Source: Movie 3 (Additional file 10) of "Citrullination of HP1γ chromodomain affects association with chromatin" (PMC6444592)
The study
The authors examine HP1γ, a chromatin protein that reads the histone mark H3K9me3, in mouse embryonic stem cells (E14 line). They track single HP1γ molecules in live cells, comparing wild type with a mutant (R38/9A) altered at two arginines of the chromodomain, with LIF or after LIF withdrawal to induce differentiation.

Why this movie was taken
It is the representative example of wild-type HP1γ after 72 h without LIF. Cells stably express HP1γ tagged with mEos3.2 and HaloTag. The tag was sparsely labelled with JF549 dye, so that spots can be followed as single molecules, and imaged with 561 nm excitation under oblique illumination. One greyscale panel, bright = dye signal. The long 500 ms exposure is meant to blur out fast-moving molecules. The caption gives 1000 frames at 500 ms; the file has 1000 frames but only about 500 distinct, so elapsed time is unsure. No clock or scale bar is printed; the tracking methods imply about 156 nm per camera pixel, if the file was not resized.

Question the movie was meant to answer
How long do individual wild-type HP1γ molecules remain visible in one place in cells cultured without LIF?

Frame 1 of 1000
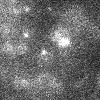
HP1γ links the H3K9me3 mark to chromatin organisation: its chromodomain grips the methylated histone tail, while its chromoshadow domain dimerises and recruits partners. In other live-cell work, most HP1 exchanges within seconds, so each molecule alternates between diffusing through the nucleus and pausing on chromatin. These mouse stem cells have gone 72 h without LIF, so they should be leaving pluripotency and remodelling their chromatin, although nothing here reports cell fate directly. The experiment asks how long a wild-type molecule stays put once it has paused.

At the start, a few HP1γ molecules already appear held in place: compact spots stand out because they remained nearly still through a long exposure, probably bound to chromatin. Moving molecules smear into haze, which also includes out-of-focus dye, so the diffuse patches cannot be read as a map of free protein. The brightest patch is much broader than the compact spots; it probably combines several labelled molecules, perhaps in an HP1-rich domain, but a dye aggregate is possible. The dim area beside it could be a nucleolus or a gap between nuclei, since no nuclear border is marked. One frame gives no residence time, and later losses could reflect unbinding, bleaching or movement out of focus.

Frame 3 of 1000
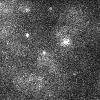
At least three HP1γ molecules seem to stay bound across this interval: the compact spot near the centre, one on the far side of the dim area from the brightest patch, and one above that keep roughly their places. That fits pausing on chromatin, where the nucleosome fibre allows only slight drift. Because the file repeats images, the step may be only 0.5 to 1 s, so this gives a minimum stay, and one exposure pair cannot show whether the chromodomain or another contact holds them.

The whole field loses about a fifth of its brightness in this single step, most simply because the first strong illumination bleaches or darkens part of the labelled pool everywhere. The weaker haze left of the central molecule and the lost shoulder of the brightest patch therefore need not mean that HP1γ there moved away faster, although local exchange could add to it. The core of the brightest patch survives. The spots that stay sharp against this general loss are the better evidence for held molecules. A faint spot at the upper edge has sharpened, perhaps a molecule settling or entering focus.

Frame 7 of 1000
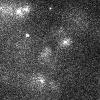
HP1γ molecules at different sites are now parting ways: some stay bound while another stops being detectable. The molecule across the dim area from the brightest patch holds its place throughout, and the one at the upper edge remains put and becomes more compact, which strengthens the idea that it settled on chromatin or came into focus. Both have lasted roughly another 1 to 2 s.

The central molecule fades first, then its compact spot is replaced by broad haze. It may have been lost partway through an exposure, which would explain the dim intermediate. Release from chromatin would leave such a blur, but bleaching beside another moving or defocused molecule would look the same.

The brightest patch keeps its position while its outline changes, consistent with labelled molecules moving around a more stable core. In the upper-left region, broad signal grows into two patches, probably mobile or out-of-focus molecules gathering there, rather than clear single binding events.

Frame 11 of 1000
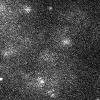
HP1γ's chromatin-held population is turning over over about 1 to 2 s. The long-held molecule across the dim area stays compact at first, and a second spot joins it nearby, probably a molecule that paused briefly. Both are then lost. The newcomer therefore had a much shorter visible stay, but unbinding, bleaching and leaving focus all remain possible for either one.

The upper-edge molecule nearly disappears, then returns dimmer in the same place. Dye blinking or a brief move out of focus explains this more simply than release and rebinding by another molecule, and shows how one stay could be counted as two.

One upper-left patch disperses while its neighbour keeps its position and weakens. I earlier treated both as mobile signal, but the second probably includes bound HP1γ. The broad patch beyond the centre also dims in place, suggesting loss of some labelled molecules from a persistent site. A bright compact spot appears at the left edge, perhaps a new arrival on chromatin.

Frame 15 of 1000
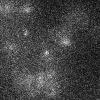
HP1γ's visible bound population keeps exchanging, with persistent sites outlasting individual molecules. The broad patch beyond the centre holds its position for another 1 to 2 s while its outline loosens, which fits a site that holds several molecules or is repeatedly visited. The patch below the centre first keeps its compact core, then only weak, spread-out signal remains. Its held molecules probably unbound, bleached or left focus, and the haze around it suggests more mobile or defocused HP1γ nearby.

The upper-edge molecule dims and then disappears, ending its visible stay. The left-edge spot is gone by the next distinct image, leaving only a faint blur farther in, so my suggestion of a new chromatin arrival is weakly supported; it may have been a brief pause.

Two compact spots appear late: one within the former central haze, one toward the upper left. Each could be a molecule newly captured by chromatin, but neither has a measurable duration yet.

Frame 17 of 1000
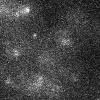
HP1γ's newest contacts prove short-lived, while the sites that looked persistent hold on. Both molecules I suggested chromatin had just captured are missing from their positions in the next distinct image, about 0.5 to 1 s later. The central one leaves only diffuse signal; unbinding, bleaching or defocus could each explain that. A compact spot now lies about three spot-widths from the lost upper-left molecule, too far for the slight drift of bound chromatin. It is either a different molecule or the same one released and caught again, so it should start a new residence time.

The persistent site at the upper left keeps its position and brightens, with a second spot and more haze beside it. This favours repeated visits by labelled HP1γ, although a focus change could contribute. The broad patch beyond the centre stays in place but dims, and some signal persists below the centre. Long-lived sites therefore need not mean long-lived molecules.

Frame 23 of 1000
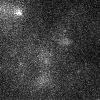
HP1γ now shows almost no isolated, stationary molecules: over roughly 1.5 to 3 s the visible population falls back to a few broad patches and haze. The compact molecule toward the upper left, whose residence time I restarted, is gone by the next distinct image, as is the one nearer the left edge. Such brief stays would fit transient chromatin contacts, but one-step loss is also how a single dye bleaches. No clear new spot replaces them, perhaps because few labelled molecules are in focus and bound at once.

The upper-left signal stays bright, but its peak shifts left by more than two spot-widths, so I was too confident in calling it one fixed site; different molecules lighting up neighbouring positions, or a moving cluster, fits better. The patch beyond the centre and the one below it keep their places while fading. They remain the better candidates for lasting HP1γ-rich regions, though out-of-focus dye could contribute.

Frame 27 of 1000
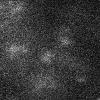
HP1γ signal is now turning over by whole patches, and no single molecule stays sharp long enough to time. The bright upper-left peak is gone by the next distinct image, leaving haze, and only a weak patch returns slightly above it. Such abrupt loss makes the lasting moving cluster I suggested less likely and favours one or a few labelled molecules that unbound, bleached or left focus.

The central region gathers into a stronger patch and keeps it for about 1 to 2 s. HP1γ molecules may be binding again where an earlier one was lost, but the patch is too broad to be clearly one bound molecule. The site beyond the centre briefly tightens, then weakens in place, while the one below spreads out.

A patch at the lower left lasts one distinct image. A broad, elongated one then appears at the left, probably HP1γ moving during the exposure or lying out of focus.

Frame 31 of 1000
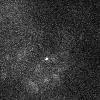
A single HP1γ molecule has probably just been caught by chromatin in the central region, giving the clearest binding candidate in many frames. A bright, compact spot replaces the broad central patch in one step and stays within about a spot-width for the rest of the interval, so its visible stay so far is at least roughly 0.5 to 1.5 s. It is slightly elongated at first, then tighter, as if it was still moving on its chromatin fibre before settling; two close molecules could look similar. The earlier patch may have been this molecule still mobile or out of focus, but another molecule arriving is equally possible.

Elsewhere the visible pool disperses. The elongated patch at the left spreads into haze and the faint lower-right one disappears. The site beyond the centre is almost gone, so I now doubt that it marks a lasting HP1γ-rich region; a few labelled molecules that left, bleached or defocused would suffice. Only weak, shifting signal persists below the centre.

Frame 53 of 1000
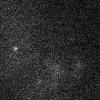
HP1γ's central molecule ends its visible stay within about 1 to 2 s, so its apparent capture lasted only a few seconds at most. An irregular streak takes its place and spreads away to one side, then shrinks to weak patches. Release and movement during the exposure would explain this, but bleaching of the held molecule beside other mobile ones would look alike. The settling I suggested was therefore not a lasting hold.

Later, after the pool has faded to haze, several HP1γ molecules become compact in a single step, three of them bright toward the left. One of these is lost while the others remain sharp, a reasonable candidate for its own release or bleaching. The other two stay for three distinct images, roughly 1 to 4 s, and vanish together as the whole field dims by about a tenth. That shared dip points to a change of focus or illumination, not coordinated unbinding, so these two stays cannot be read as residence times. The region below the centre brightens with the sharp molecules but stays broad, then largely disperses.

The compact spot now at the left lies several spot-widths from the earlier ones, so it begins a new stay.

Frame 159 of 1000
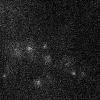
HP1γ now shows a longer-lived bound population beside the brief visits. The field stays dim for one more image, then recovers in one step as at least six compact molecules appear together; refocusing explains this better than simultaneous captures. One sits at the left edge, within about a spot-width of a molecule lost at the dip, so that loss was probably optical. It then stays compact in every distinct image for roughly 26 to 51 s, so unseen replacement is unlikely and the dye survives that long. Other work gives half-recovery of HP1γ at mouse heterochromatin after roughly 7 to 11 s (PMC2701926), so this stay would be unusually long.

A second molecule, left of centre, holds over the same period while haze gathers around it and a bright neighbour visits for only 1 to 3 s. A site above the centre lasts roughly 20 to 41 s and is briefly double-lobed, suggesting two neighbouring molecules or movement. Just below it, a sharp molecule stays for roughly 12 to 23 s, then is lost. The lower patch also keeps its place but is broad, so it may hold several molecules or one out of focus.

The left molecule that began a new stay lasts one more image. A compact spot at the lower right is new.

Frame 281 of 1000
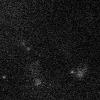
HP1γ's long-lived bound population now stands out as the visible mobile pool thins, probably through bleaching of the labelled molecules. The left-edge molecule is compact in every distinct image, extending its apparent stay to roughly 56 to 112 s. It fades and brightens again, so the earlier dimming was not the start of its loss; blinking or small focus changes fit better.

The bright site left of centre is equally old and equally unbroken. Its surrounding haze clears and it narrows to one compact spot, which suggests a chromatin-held molecule outlasting mobile or briefly bound neighbours. With no dark gap at either site, replacement would have to happen within one exposure, so a single held molecule is the simpler reading.

The lower patch persists but remains broad, so it cannot be timed as one molecule. The compact spot above the centre disappears in one step after roughly 30 to 59 s, as expected for one molecule released or one dye bleaching. At the lower right, a molecule holds for 5 to 10 s about two spot-widths from the earlier one. After a long absence, a spot then returns within a spot-width of the first position beside a new broad patch; rebinding or another molecule's arrival could explain this, so it begins a new stay.

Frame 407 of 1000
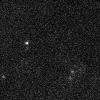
HP1γ now shows both behaviours side by side: two sites hold signal without a break while molecules elsewhere come and go. The left-edge site extends its apparent stay to roughly 88 to 175 s. It sometimes falls to about half its usual brightness but never goes dark, which favours one fluctuating or refocusing molecule over replacement.

The site left of centre is just as old. It dims by about a third and stays compact; a uniform rise in background partway, probably stray light, makes it look fainter than it is. Slow axial movement could explain the dimming. The bright spot about two spot-widths away is seen only in the last three images, so it is a new arrival.

The lower patch vanishes within one image early on, after roughly 59 to 118 s. Such abrupt loss fits one confined or defocused emitter better than a large cluster draining gradually. At the lower right, a molecule holds for 4 to 9 s where the previous interval ended, another for 3 to 7 s about two spot-widths away, and then the first place is occupied again. Together with the earlier visit, this suggests one chromatin region that is revisited, although blinking could mimic it.

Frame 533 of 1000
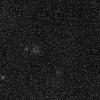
HP1γ's lasting sites persist while a sharply held molecule proves brief. The bright newcomer left of centre loses its sharpness and shifts in the next image, after only 1 to 3 s, and a broader patch then occupies its place. That could be the same molecule held less tightly or slipping out of focus, or another one. The left-edge site stays compact, arguing against a field-wide focus change. It dims at times but never disappears, and its apparent stay reaches roughly 120 to 240 s.

The patch at the newcomer's site merges with the older spot beside it into one elongated signal for roughly 26 to 52 s, then goes in a single image, leaving the older compact spot where it was. That chromatin site therefore outlasts its neighbour, although the overlap makes its identity less certain. A broader patch on the other side recurs over a similar time. Broad signal that stays in place could be bound HP1γ slightly out of focus, so breadth alone does not mean mobility.

A compact molecule below these patches recurs over roughly 7 to 14 s with gaps. At the lower right, the spot at the revisited place is lost early, after roughly 7 to 13 s in all. Its neighbouring place then lights up three more times, for a few seconds each, which strengthens the case for preferred regions.

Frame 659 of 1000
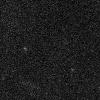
HP1γ's bound signal rests on the two old sites plus one conspicuous newcomer. The compact site left of centre stays within about a spot-width in nearly every image, bringing its apparent stay to roughly 150 to 300 s. Its broader neighbour is lost early. The older spot recovers some brightness, so its earlier weakening was not irreversible loss of labelled molecules; refocusing fits better.

The left-edge site stays visible but drops to about half its brightness in one step near the end, after roughly 147 to 295 s. The site left of centre does not dim with it, so the cause is local: one of two dyes lost, or this molecule moving axially.

Midway, a bright, sharp molecule appears about three spot-widths from the left-of-centre site. It goes dark for a few images twice and returns to the same place each time, spanning roughly 16 to 33 s, which fits a blinking dye or repeated capture by the same chromatin. Another, well below it, lasts only 2.5 to 6 s. At the lower right, both previously visited places are occupied again, one after the other, and the second still shows a faint compact spot.

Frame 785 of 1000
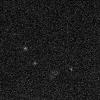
HP1γ's visible bound pool again includes a second lasting site, toward the lower right. The faint molecule there is dark for roughly 12 to 25 s, then a brighter compact spot appears within about a spot-width of its position and holds for roughly 15 to 30 s. It goes dark for about five images and returns to the same place near the end. The same molecule may have blinked or refocused, or another may have bound the same chromatin region, so timing should restart at each return.

The site left of centre appears in nearly every image, extending its apparent stay to roughly 180 to 365 s. It dims briefly while the lower-right spot stays bright, then recovers, which favours local axial motion or dye fluctuation over a field-wide focus change.

The left-edge site loses its compact spot at the start, ending a clear stay of roughly 150 to 300 s. Only an intermittent residue near the limit of detection remains for part of the interval before it too is lost. Dimming by half and then again points to more than one dye or to gradual defocus, so this was not a clean single release. A sharp molecule below the left-of-centre site appears only near the end, seen for about 2 to 3 s so far; the broad patch nearby may be mobile or defocused HP1γ.

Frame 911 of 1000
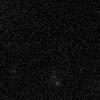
HP1γ's longest-lasting clear site goes dark in this interval. The spot left of centre stays compact in every image, bringing its apparent stay to roughly 210 to 420 s. Over its last 5 to 10 s it brightens, up to about twofold, and shifts by about 0.1 µm, then disappears completely within one image. A second labelled HP1γ arriving too close to resolve would explain the brightening, and HP1 can dimerise, but both signals ending together would then need joint release or a move out of focus. A change in focus or dye brightness on one molecule is also possible. The abrupt end fits release or bleaching better than slow depletion of a cluster; nothing yet shows whether it returns.

The lower-right molecule and the sharp one below the left-of-centre site both disappear early, the latter after only 3 to 7 s. Because the lasting site stays focused then, a field-wide focus change is unlikely. The uniformly darker background soon afterwards leaves the lasting spot's brightness almost unchanged, so it probably reflects less stray light, not lost HP1γ.

Late haze appears at several places, including near the lost lower-right molecule, probably mobile or defocused HP1γ. A broad spot below the centre is followed by a compact one several spot-widths away, with weak signal left between them. Movement or a different molecule could explain this, so the final spot starts a new stay.

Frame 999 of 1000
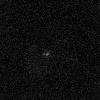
HP1γ ends the movie with no long-held molecule in view, only visits at changing places. The spot that began a new stay below the centre is replaced in the next image by a brighter one about two spot-widths away, and that is gone one image later. The first signal may be the same molecule moving, since the step is larger than bound chromatin should allow, or two molecules in turn. The lasting left-of-centre site shows no sustained return. Bleaching has probably depleted the labelled pool and the field is nearly empty for a while. Broad haze then appears at changing places without one clear spot holding its place.

Near the end, a weak spot recurs just left of the centre. A brighter compact molecule then appears about two spot-widths from it and holds its place through the last six images, at least 2.5 to 5 s. Both are visible together in several images, so two nearby bound molecules explain them better than one that shifted during an exposure. The bright one's stay is cut off by the movie's end.

Overall, HP1γ shows apparent stays from about a second to several minutes. Bleaching, blinking and focus changes prevent reading these directly as binding times.

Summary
HP1γ molecules alternate between moving through the nucleus and pausing on chromatin, where the chromodomain can grip H3K9me3; only pauses stay sharp through a long exposure. Elapsed time is uncertain: the movie spans about 250 to 500 s. At the start, several compact, probably bound molecules sit among haze and a broad bright patch, and the field darkens fast, by a fifth in the first step, most simply through bleaching. Over the first 13 to 27 s, molecules appear and vanish within about 0.5 to a few seconds, partly because of a field-wide dip around frames 53 to 55, probably a focus change. At frame 57 at least six compact molecules appear together, including two long-lived ones. The left-edge site then stays compact without a break for roughly 150 to 300 s, halves in brightness and fades. The site left of centre lasts roughly 210 to 420 s, brightens, then goes dark in one image. Brief visits continue beside them, several at the same lower-right places. The movie ends with one compact molecule held for its last six images and a dimmer neighbour. Nothing here reports differentiation or the methylation mark itself.

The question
The movie answers this partly. Individual HP1γ molecules appear to stay visible from under about 1 s to tens of seconds, and two sites last minutes. Brief stays show in frames 11 to 17, where newcomers vanish by the next distinct image, and in frames 27 to 53, where the central molecule lasts a few seconds at most. Intermediate stays show in frames 57 to 103 (near the centre, 12 to 23 s) and 77 to 195 (above the centre, 30 to 59 s). Long stays show in frames 57 to 661 (left edge) and 57 to 903 (left of centre, partly overlapped by a neighbour in frames 411 to 515). Among about 110 signals seen in more than one image, roughly a dozen last 16 images or longer. Both long sites stay detectable through essentially every image, so repeated replacement is unlikely. They also shift relative to each other by roughly 0.4 µm, so both being dye stuck to the glass is unlikely. Bleaching, blinking, defocus and uncertain timing still prevent a binding time, and one field gives no distribution or comparison with the mutant or LIF.

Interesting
1. Brief and minutes-long stays coexist in one field, so bleaching alone may not explain every brief one. HP1γ at mouse heterochromatin half-recovers in about 7 to 11 s by FRAP (PMC2701926), so the two long stays would be a rare tail. HP1γ may have weak and stable contacts, perhaps chromodomain-only versus dimer- or partner-supported. Moderately sure of the contrast, unsure of the cause. Test with varied dark intervals, an H2B-HaloTag bleaching control, and chromodomain or dimerisation mutants.

2. One lower-right place, within about a spot-width, holds a compact molecule six separate times between frames 271 and 791, for about 2 to 30 s each, more often than expected when positions are scrambled locally. A second place about two spot-widths away is also visited repeatedly. This chromatin could recapture HP1γ, but one molecule blinking or moving in and out of focus is an alternative. Moderate confidence in the clustering, low in the cause. Test with two HaloTag dye colours, looking for colour switches at one site, and continuous three-dimensional tracking.

3. The left-of-centre spot brightens up to about twofold over frames 883 to 903, shifts by about 0.1 µm and then vanishes in one image. A second HP1γ joining it, perhaps as a dimer partner, is possible, but a focus or dye change could look the same. Low confidence. Test with two-colour labelling of HP1γ and a dimerisation mutant.

